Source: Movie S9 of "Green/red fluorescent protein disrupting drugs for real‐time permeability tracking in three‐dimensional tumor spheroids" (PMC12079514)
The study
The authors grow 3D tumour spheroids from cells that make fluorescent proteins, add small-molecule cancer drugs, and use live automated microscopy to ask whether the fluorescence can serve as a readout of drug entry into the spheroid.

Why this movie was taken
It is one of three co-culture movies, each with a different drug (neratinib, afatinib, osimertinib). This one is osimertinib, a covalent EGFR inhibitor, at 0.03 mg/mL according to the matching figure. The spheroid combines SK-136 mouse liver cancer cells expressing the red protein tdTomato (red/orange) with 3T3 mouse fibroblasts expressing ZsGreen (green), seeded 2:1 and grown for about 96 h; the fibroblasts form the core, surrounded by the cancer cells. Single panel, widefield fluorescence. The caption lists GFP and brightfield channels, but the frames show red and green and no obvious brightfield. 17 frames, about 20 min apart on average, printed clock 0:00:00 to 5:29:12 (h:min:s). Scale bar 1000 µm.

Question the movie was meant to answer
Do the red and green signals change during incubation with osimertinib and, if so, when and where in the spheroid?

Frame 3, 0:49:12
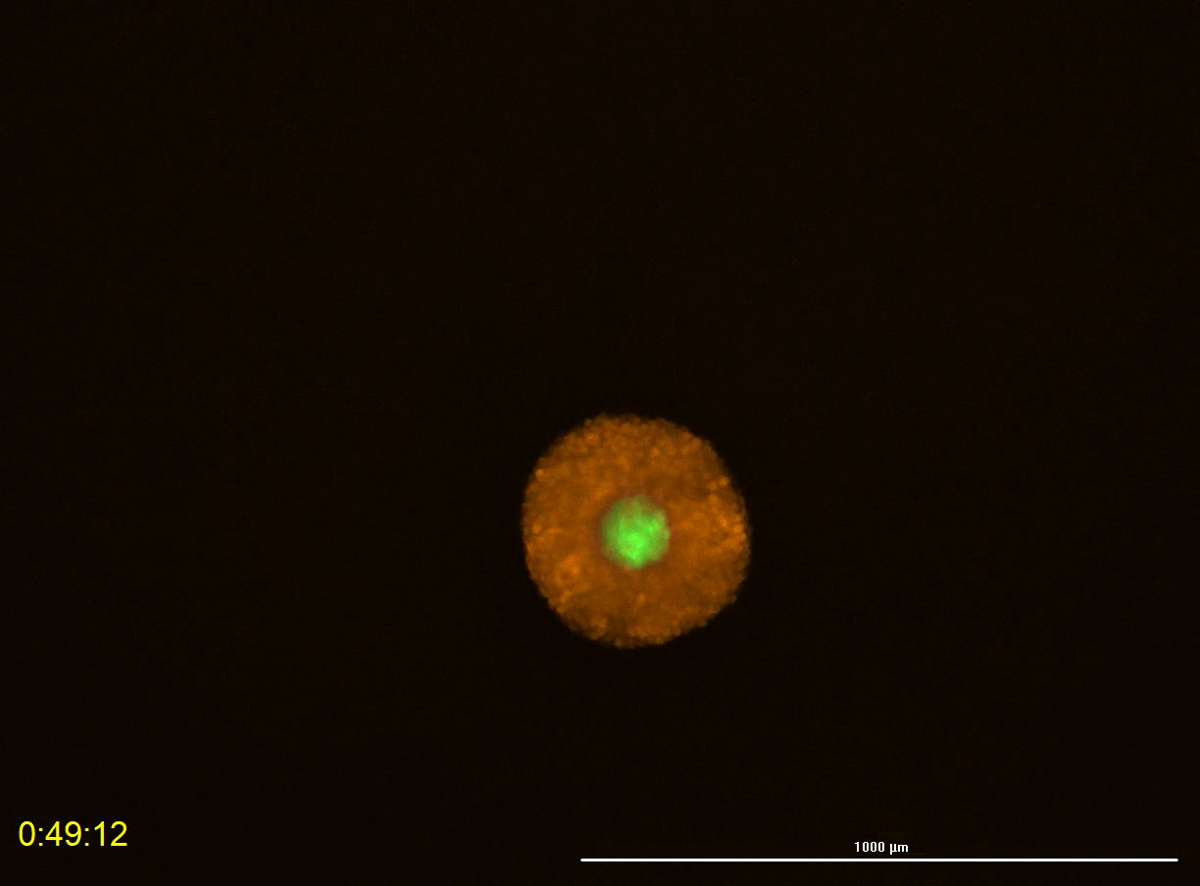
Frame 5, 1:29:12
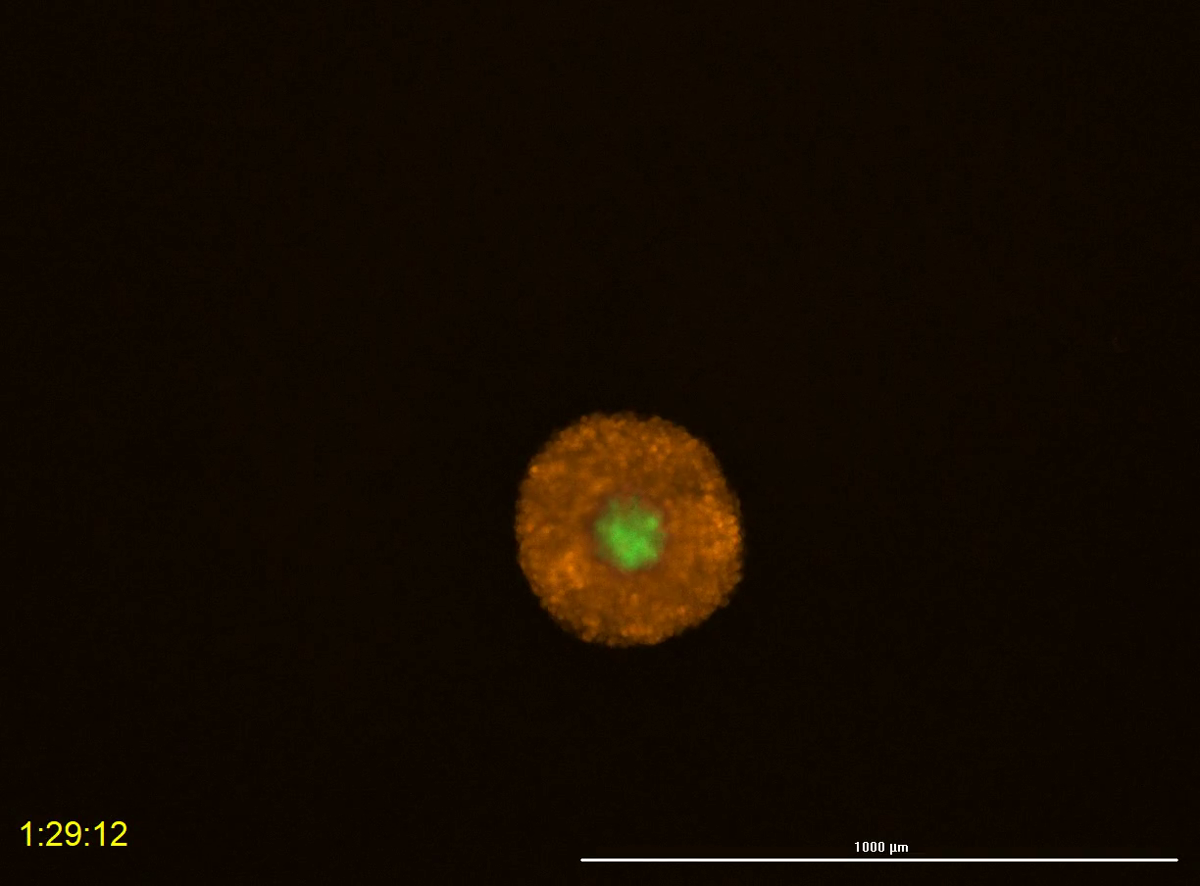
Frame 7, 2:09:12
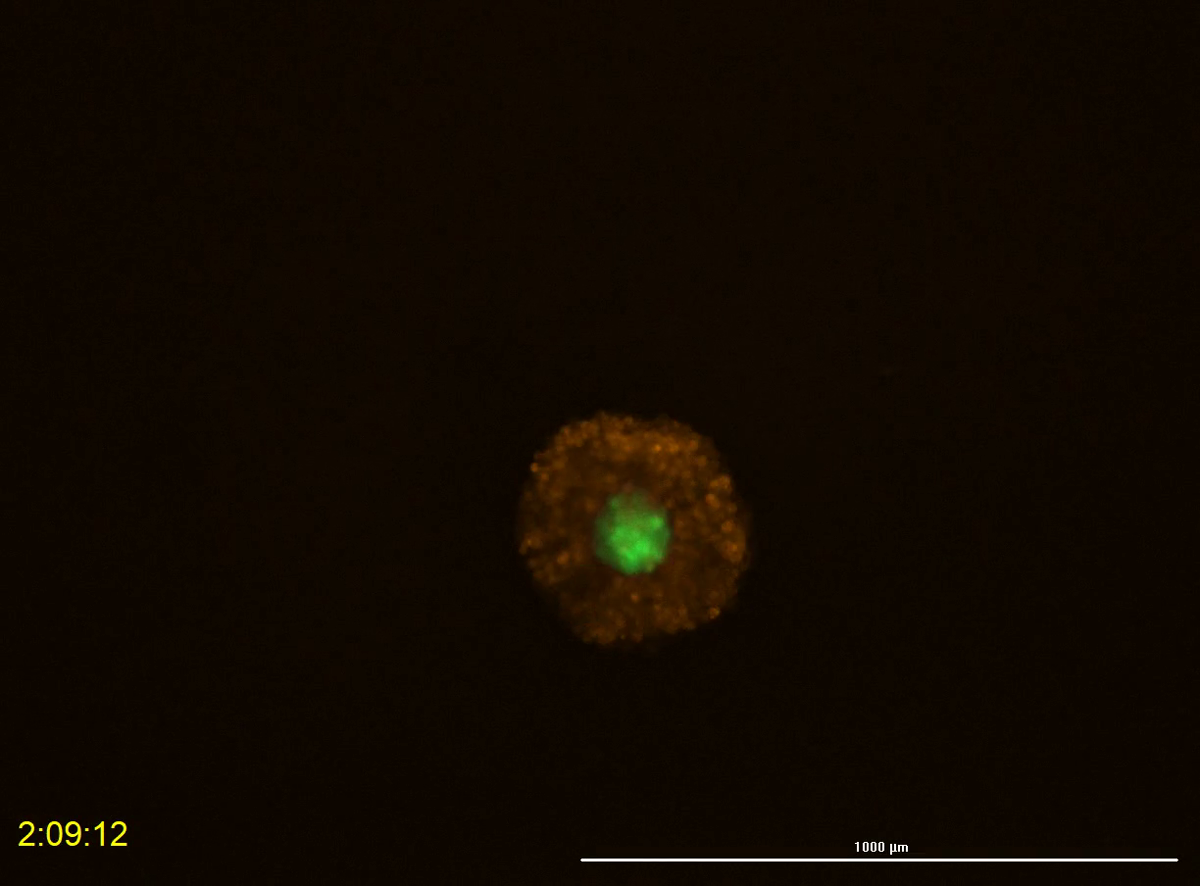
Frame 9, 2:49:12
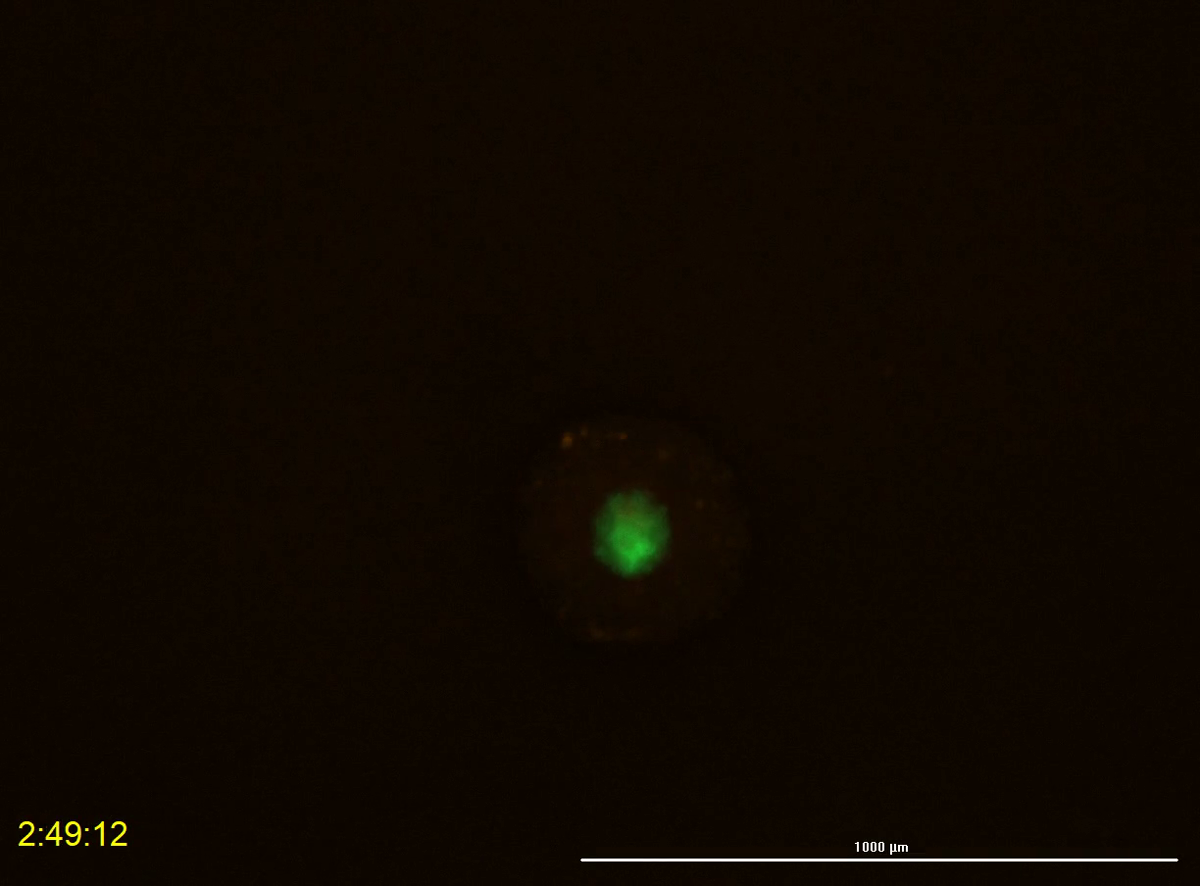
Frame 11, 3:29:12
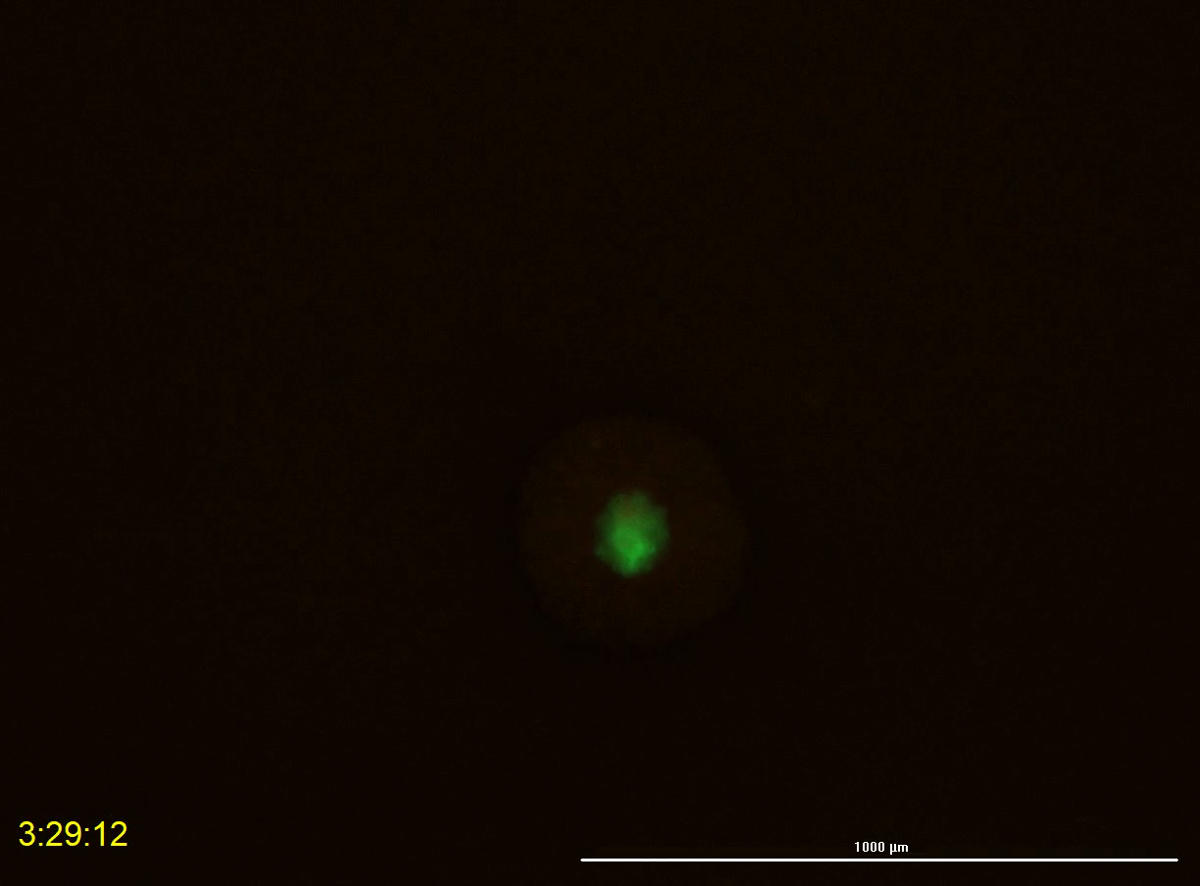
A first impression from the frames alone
The last cancer cells to keep tdTomato sit at the rim, nearest the drug source. Seen: as the shell darkens, scattered bright rounded cells persist mostly near the outer edge, and the final specks at 2:49 are at the rim. Known: diffusion from the medium should expose rim cells first. Inference: loss is probably not ordered by drug arrival; inner cells may be stressed by low oxygen or nutrients, and rim cells may have more ATP for efflux and membrane repair. Alternatively, emptied cells may overlie the inner ones, or rim cells may simply be in better focus. The neratinib co-culture, by the earlier notes, darkens from outside first, so the order may depend on the drug.

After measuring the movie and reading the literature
Rim cells do not clearly glow longest
As osimertinib darkens this one mini-tumour, red cells fade at nearly the same time at every depth, leaving scattered bright cells with no lasting preference for the edge; a sustained edge advantage was seen in one sister movie (afatinib) only.

Tests that matter most could not be run: there are no optical sections, no untreated movie, no second osimertinib co-culture movie, and the paper's SK-136 radial plot (Fig. S5d) could not be opened.

A spheroid takes up drug from its surface, so its rim should darken first. The first reader saw the last red cells at the rim under osimertinib. Scattered bright cells do persist, and the brightest specks at 2:49 lie near the outline. Counting does not bear out a rim preference. From 1:29 to 2:29, outer bright spots fell from 68 to 25 and inner ones from 65 to 33; their edge share went from 51% to the 43% expected from area, and 7 of the last 13 spots were outer (p=.6).

Brightness agrees. The rim kept slightly more red than the inner shell at 1:49 (.83 vs .75) and 2:09 (.42 vs .35), but not at 2:29 (.11 vs .12). The early excess is fragile to centring and background, and appears in 3 of 3 co-cultures, including neratinib, which then darkens outside-in. It is therefore no sign of osimertinib-specific survival. Focus, haze or bleaching may cause it; that is untested.

The measure can detect order. Neratinib's rim kept .15 at 2:49 and its inner shell .35, as the authors' shrinking ring predicts. Afatinib's rim kept .68 and inner shell .41, in 12 of 12 sectors. This is one spheroid, seen in projection, and even there the last bright spots are not at the rim (7 of 27 at the end, against 43% expected). A loose aggregate beside it lost red before the rim did, so contact with medium alone does not protect.

The paper's stills conflict. An apparently different osimertinib co-culture keeps red near the core at 120 min (Fig. 6b), against a rim bias. Low-dose SK-136 spheroids show specks at the outline (Fig. 3b), for it. The authors allow both direct chemistry and cytotoxicity as causes of signal loss.

Depth order that changes with the drug is old: inner EMT6 cells are more sensitive to CCNU, outer ones to two other drugs. P-glycoprotein can change spheroid drug uptake, but efflux, oxygen and ATP were not measured here.

I conclude near-synchronous loss with cell-to-cell scatter, about 70% likely for this spheroid. What might be new is a drug-dependent order of tdTomato loss, resting on one movie per drug.

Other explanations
(1) Inner cells truly lose signal sooner, or rim cells survive by efflux/repair: about 10% for S9, about 25% for S8. Needed tests (efflux inhibitor, oxygen/ATP marker, optical sections) cannot be run here. For: S8 band brightness, Fig. 3b. Against: neratinib S7; Fig. 6b osimertinib; spot counts in S9 and S8; the satellite aggregate in S8, bathed by medium, fell from 60,357 at frame 3 to 9,617 at frame 7 (38,380 at frame 5, so .25 left) while the main rim kept .84.
(2) Projection: the 'inner' image area includes top and bottom caps, which are also surface; fading there may be cap cells first. About 12%. Neratinib needs an added drug difference.
(3) Bleaching or haze as main cause of the pattern: about 5%. DMSO red falls to about 60-65% by 300 min (Fig. 6d): too small for the near-total loss, but able to shape early inner dimming.
(4) Compression: macroblocks at frame 9-10 levels make the last specks unreliable. About 3%.

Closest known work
PMC2001700 (opened), nearest: in large EMT6 spheroids outer cells are more sensitive to adriamycin and nitrogen mustard, inner cells to CCNU. Same: depth order depends on the drug and can be inverted. Differs: survival assay, other drugs. Left as new: only the possibility of such an inversion for tdTomato loss under afatinib (1 movie), not established for osimertinib.
PMC12079514 (source, opened): same assay, drug-dependent radial order, radial profiles plotted.
PMC2394330 (opened): P-gp lowers fluorescent-drug accumulation in spheroids, restored by nicardipine; attenuation limits imaging to 80 µm. Differs: a resistant line, not rim-specific protection.

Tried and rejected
First S9 edge-depth profiles merged background and misregistered frames 6-7; redone with corrected centring. Circular profile is contaminated centrally by the green core. The outermost 0-8 px was not used because outline shifts dominate it. One arc as a drug-supply side: not testable in one spheroid. Cal33 profiles use a fixed radius, so their outer bin mixes in outline change. S8 as support for 'last cells at the rim': rejected, since its spots stay near area expectation (39-46% at frames 5-14) and end below it, and its band excess is gone by frame 15 (.049 vs .026, p=.34).

